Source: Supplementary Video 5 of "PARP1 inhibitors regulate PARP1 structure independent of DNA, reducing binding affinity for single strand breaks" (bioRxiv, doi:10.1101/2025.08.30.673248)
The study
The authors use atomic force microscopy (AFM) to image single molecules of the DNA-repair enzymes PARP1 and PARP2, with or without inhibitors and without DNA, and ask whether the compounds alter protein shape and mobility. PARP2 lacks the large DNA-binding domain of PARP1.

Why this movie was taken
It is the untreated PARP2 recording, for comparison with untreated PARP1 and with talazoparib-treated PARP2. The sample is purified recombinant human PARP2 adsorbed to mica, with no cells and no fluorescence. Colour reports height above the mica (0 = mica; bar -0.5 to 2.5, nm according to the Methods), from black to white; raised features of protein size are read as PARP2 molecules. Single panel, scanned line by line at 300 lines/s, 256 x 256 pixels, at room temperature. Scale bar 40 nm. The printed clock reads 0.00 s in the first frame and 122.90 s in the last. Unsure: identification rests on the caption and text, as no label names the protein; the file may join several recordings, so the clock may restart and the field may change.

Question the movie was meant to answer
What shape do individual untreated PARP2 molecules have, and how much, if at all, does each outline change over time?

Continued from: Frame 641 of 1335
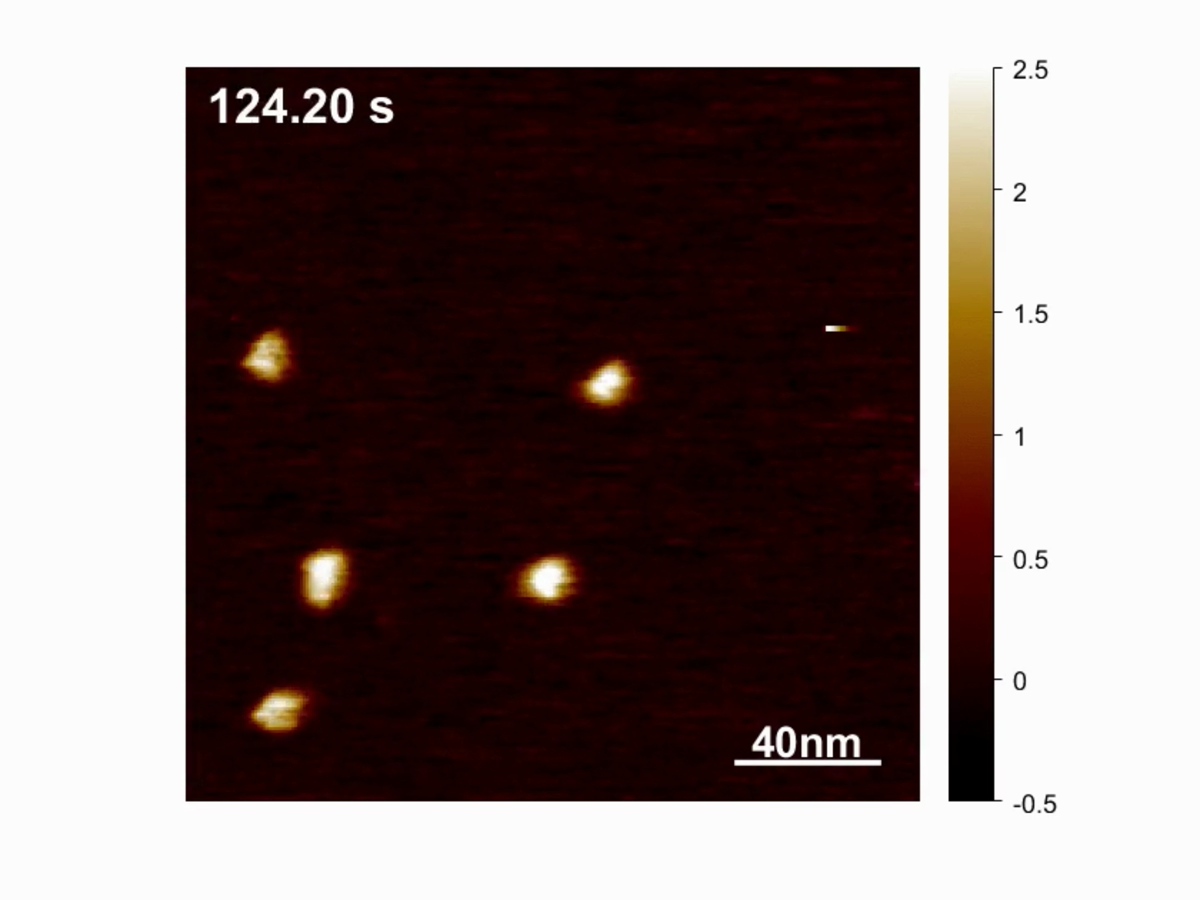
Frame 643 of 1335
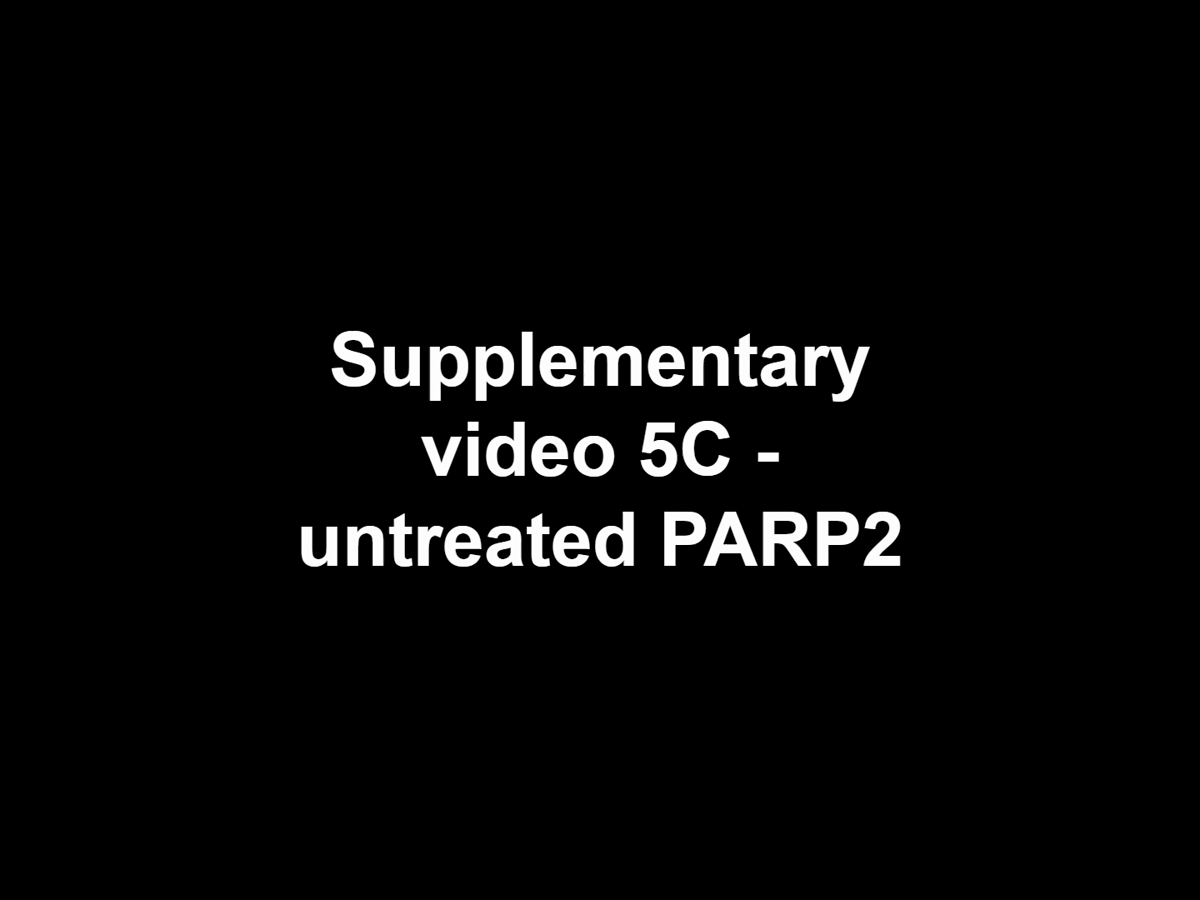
The PARP2 molecules have not left the mica: the recording ends at 124.20 s, and a title card announces another one, labelled 5C and named as untreated PARP2. No molecular event can be read from this interval. The field just seen was 5B, which opens with its own title card naming untreated PARP2.

Over about two minutes, the five anchored molecules stayed compact, rocking or shifting by a few nanometres. One probably lost an attached piece, mobile protein touched several of them briefly, and none opened into an extended chain. This fits folded, autoinhibited PARP2 without DNA, but five molecules in one field could share the same adsorption or tip conditions. If molecules at fresh sites also stay globular with small, reversible changes, compactness is more likely a property of PARP2 than of this field.

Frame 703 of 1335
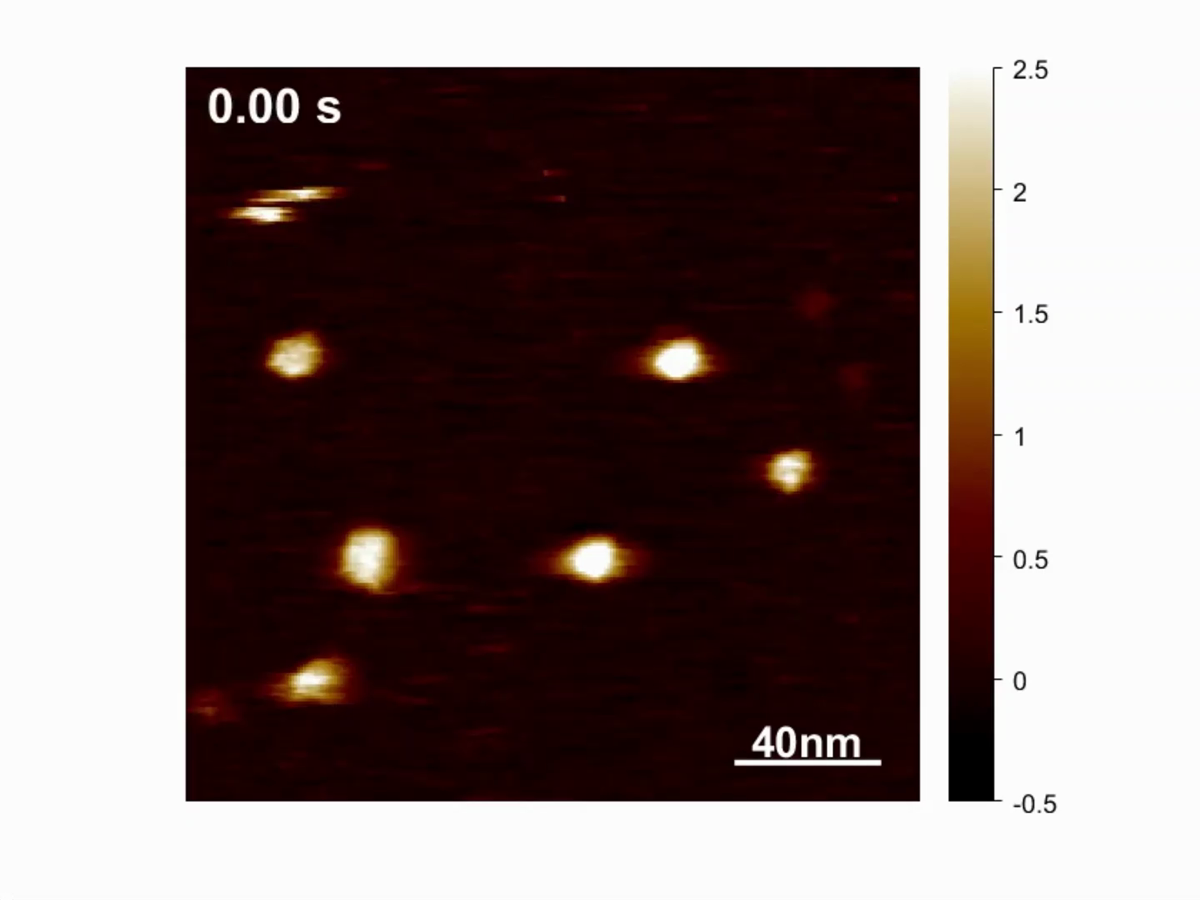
Much the same PARP2 molecules probably return in this new recording, whose clock is back at 0.00 s. It shows six well-separated molecules about 12 to 18 nm across, and five of them form nearly the constellation seen in 5B, matching within about 7 nm once shifted. The small mismatches could come from scan distortion. So this is probably a second look at anchored molecules, not an independent field: they are still compact and none is drawn out into a chain of domains, but that does not test compactness on new molecules. The upper-left one has not regained the footprint it had before losing a piece.

The molecules still differ. Two have tall cores that exceed the 2.5 nm scale. The small right-hand one, absent from the earlier constellation, shows two close lobes, perhaps its WGR and catalytic regions, and the lowest is elongated. The broadest, at lower left, was also the broadest in 5B, so its size is a lasting feature, perhaps of a flatter-lying molecule or a dimer.

Near the upper-left corner, a protein reaching over 2 nm appears only as two offset streaks, so it probably moved between scan lines and is weakly held. Patches of roughly 0.5 nm look too low for intact PARP2 and may be fragments. Mobility needs later frames.

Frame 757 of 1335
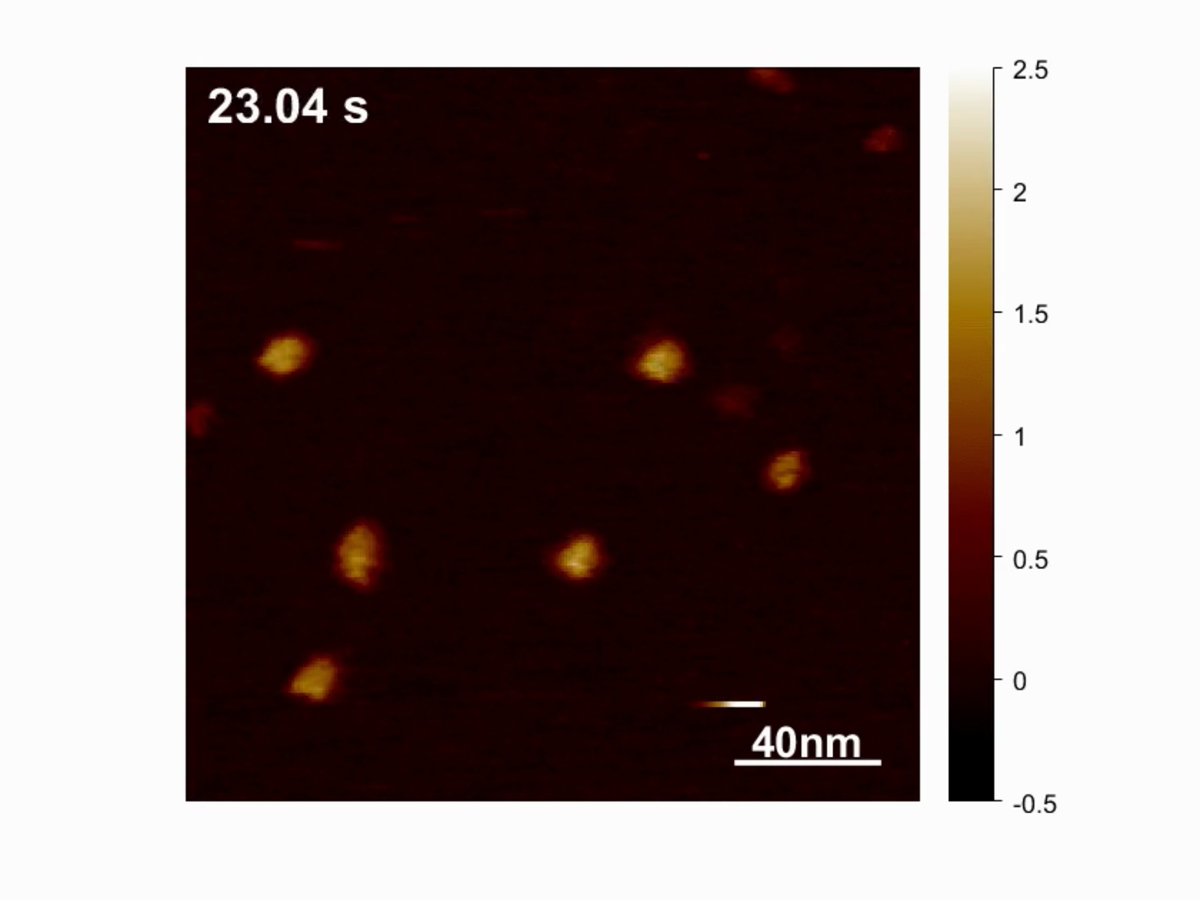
A mobile protein docks on one anchored PARP2 and leaves again, while the anchored molecules stay compact. Streaks approach the upper-left molecule to just above it at 1.28 s. From 2.56 to 5.12 s that molecule is wider and taller, over 2.5 nm high and about 210 to 250 nm² in area, and no separate streaks remain. At 6.40 s streaks lead away from its top toward the corner, and by 7.68 s it is back to about 130 nm². The arrival, growth, departure and recovery in sequence make a contact of about 4 s more likely than reorientation, although no joint is resolved and the tip may have moved the visitor.

The lowest molecule goes from a smeared outline to a tilted oval by 3.84 s and keeps that form; a low particle beside it at 1.28 s may have been part of the smear. The right-hand one sits about 3 nm farther from its upper neighbour from about 20 s, so it may have slid or pivoted.

All six read lower at 15.36 s, higher by 16.64 s and lower again at 23.04 s, more likely changing tip force than synchronous refolding. Particles of 0.5 to 1.5 nm appear in different places, consistent with weak binding.

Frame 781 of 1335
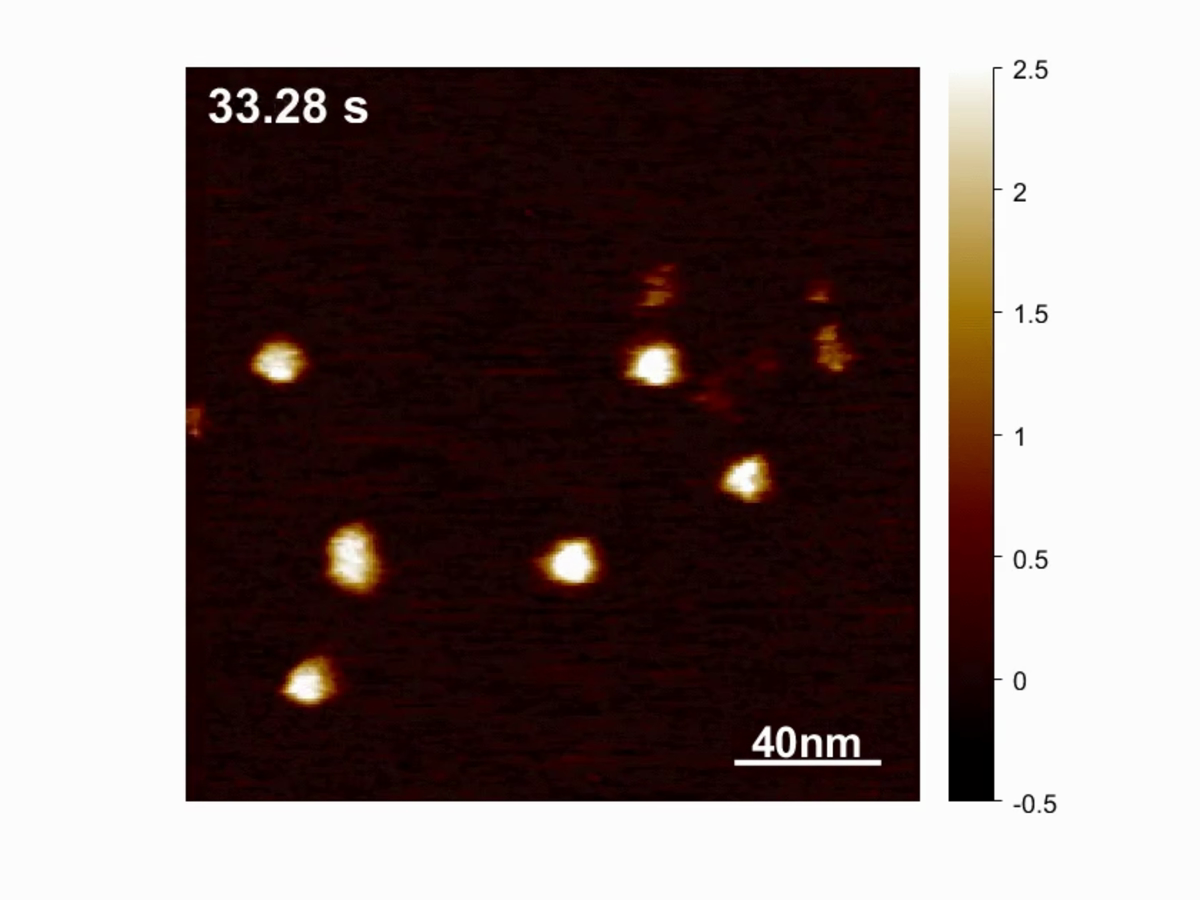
One anchored PARP2 molecule now moves across the mica while staying folded. The right-hand molecule shifts about 9 nm away from its upper neighbour between 24.32 and 26.88 s, then changes direction in steps of several nanometres, ending about 9 nm to the left of its starting place relative to that neighbour. The other five keep their spacing, so this is not stage drift. Its mica contact is probably weak, letting heat or tip pushes make it slide or roll. Its outline goes from a core with a hooked upper lobe to triangular, oval and triangular again. The streak above it at 26.88 s suggests motion during scanning, so its lobes cannot be assigned confidently to separate domains.

All six read tall again from 24.32 s, supporting changed tip force. Particles of about 1 to 1.5 nm change sites; one appears about 20 nm above the upper-right molecule at 33.28 s, without joining it. The 0.5 nm patch below that molecule largely stays put, so not all the low material is mobile.

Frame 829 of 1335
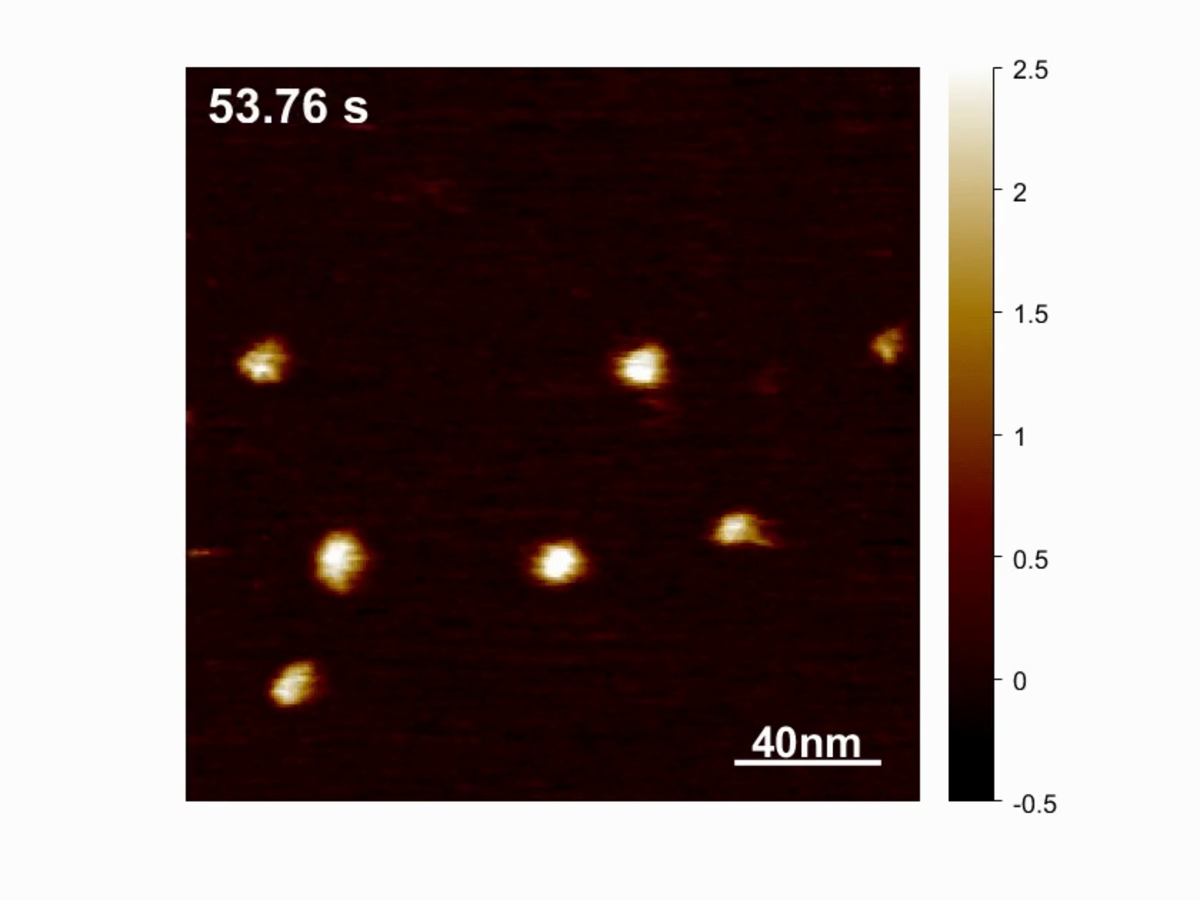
The right-hand PARP2 molecule keeps wandering and repeatedly meets a smaller particle, so its long outlines probably come from those meetings rather than from unfolding. It approaches its upper neighbour to about 29 nm by 37.12 s, pauses near 39.68 to 43.52 s, and ends about 12 nm farther from that neighbour than it began. At 43.52 s a particle about 1 nm high lies some 23 nm below it; at 44.80 s a low lobe is joined to it on that side, making an outline of 21 nm; at 46.08 s the particle is separate again, about 13 nm below; and at 47.36 s the two merge into a column about 27 nm long. The wanderer is shorter again at 48.64 s, compact by 49.92 s, and low with a short tail at 53.76 s. The arc at 39.68 s is less clear, but low material already lay between the two molecules at 38.40 s. True domain opening is not needed to explain any of these, though it cannot be excluded.

The other five hold their spacing and stay compact. The upper-right molecule gains a low shoulder for one scan at 43.52 s and a longer side lobe at 48.64 s, gone at 49.92 s. Both fit passing contact with weakly held material, perhaps protein fragments.

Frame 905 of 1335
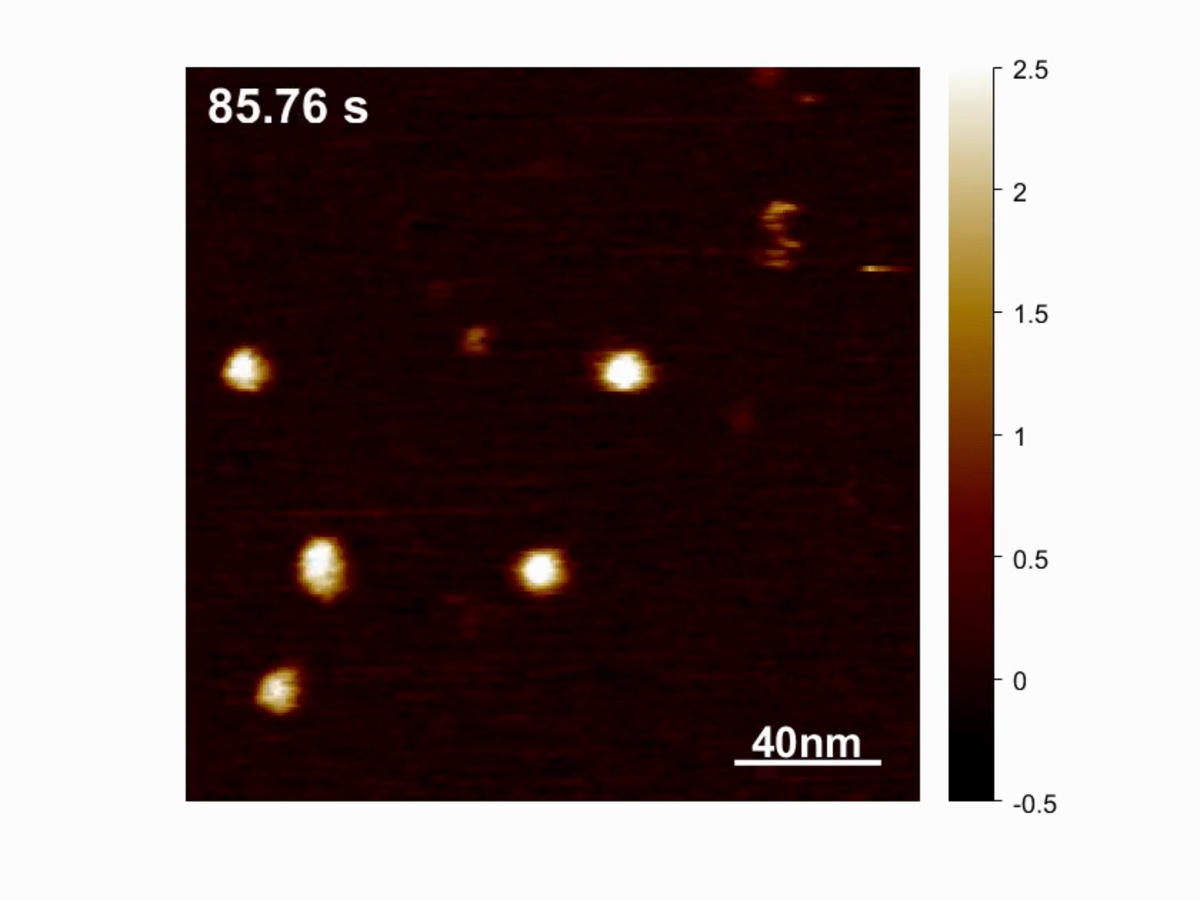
The wandering PARP2 molecule crosses the mica to the lower-central molecule and clings to it for a few seconds, while the other anchored molecules stay compact. Scan by scan it lies about 45 nm from that molecule at 55.04 s, 29 nm at 56.32 s and 25 nm at 57.60 s, then appears as a split outline on the far side at 58.88 s, below left at 60.16 s and below at 61.44 s. At 62.72 s a lobe is joined to the lower-central molecule's right side, enlarging its footprint from about 150 to 240 nm². It is then drawn out downward at 64.00 to 65.28 s and lobed on the left at 66.56 s. By 67.84 s it is back to size, and a protein sits about 39 nm below it. The steps make this probably one molecule throughout, although the 44 nm jump across the anchored one could hide a swap.

Contact at three sides suggests weak, non-specific adhesion rather than one docking face, and tip pushing may contribute. It also makes the column and arc described earlier look more like contact and motion than domain opening. Broken fragments at 70.40 s and a hooked outline at 85.76 s may be other mobile protein, since another particle was already present to the right at 69.12 s.

The lowest molecule changes from a tilted oval to a rounder form, probably by rocking. The other anchored outlines only fluctuate, as expected of folded PARP2.

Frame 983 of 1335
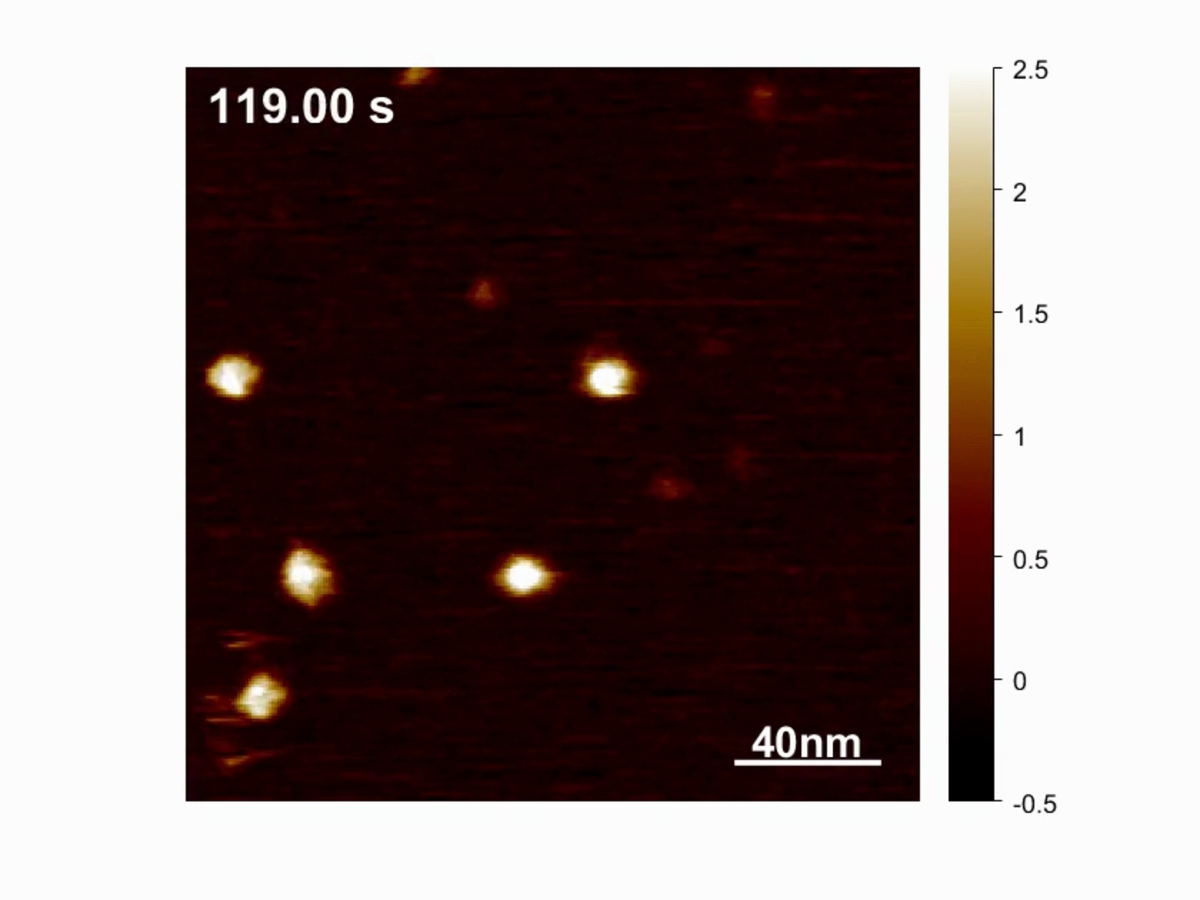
The anchored PARP2 molecules remain compact for another 33 s. All five drift together by about 4 to 5 nm with nearly unchanged spacing, so their mica contacts hold. The upper-left molecule is triangular at 97.28 s, partly from a smeared scan line, a tilted oval at 102.40 s and rounder at 108.80 s. Low fragments lay against it at 92.16 s, so a passing protein may have nudged it, but rocking or domain jostling would look the same. The broad lower-left molecule stays elongated while its edges fluctuate, perhaps from a lasting orientation or a dimer.

Weakly held material behaves differently. A particle of about 1 nm or less between the two upper molecules shifts roughly 14 nm between 85.76 and 88.32 s, then keeps its place through 119.00 s, suggesting it found a stronger binding site. At 119.00 s, broken streaks above, beside and below the lowest molecule probably record a protein hopping around it during a single scan. The lowest molecule stays folded in place, and no attachment is resolved.

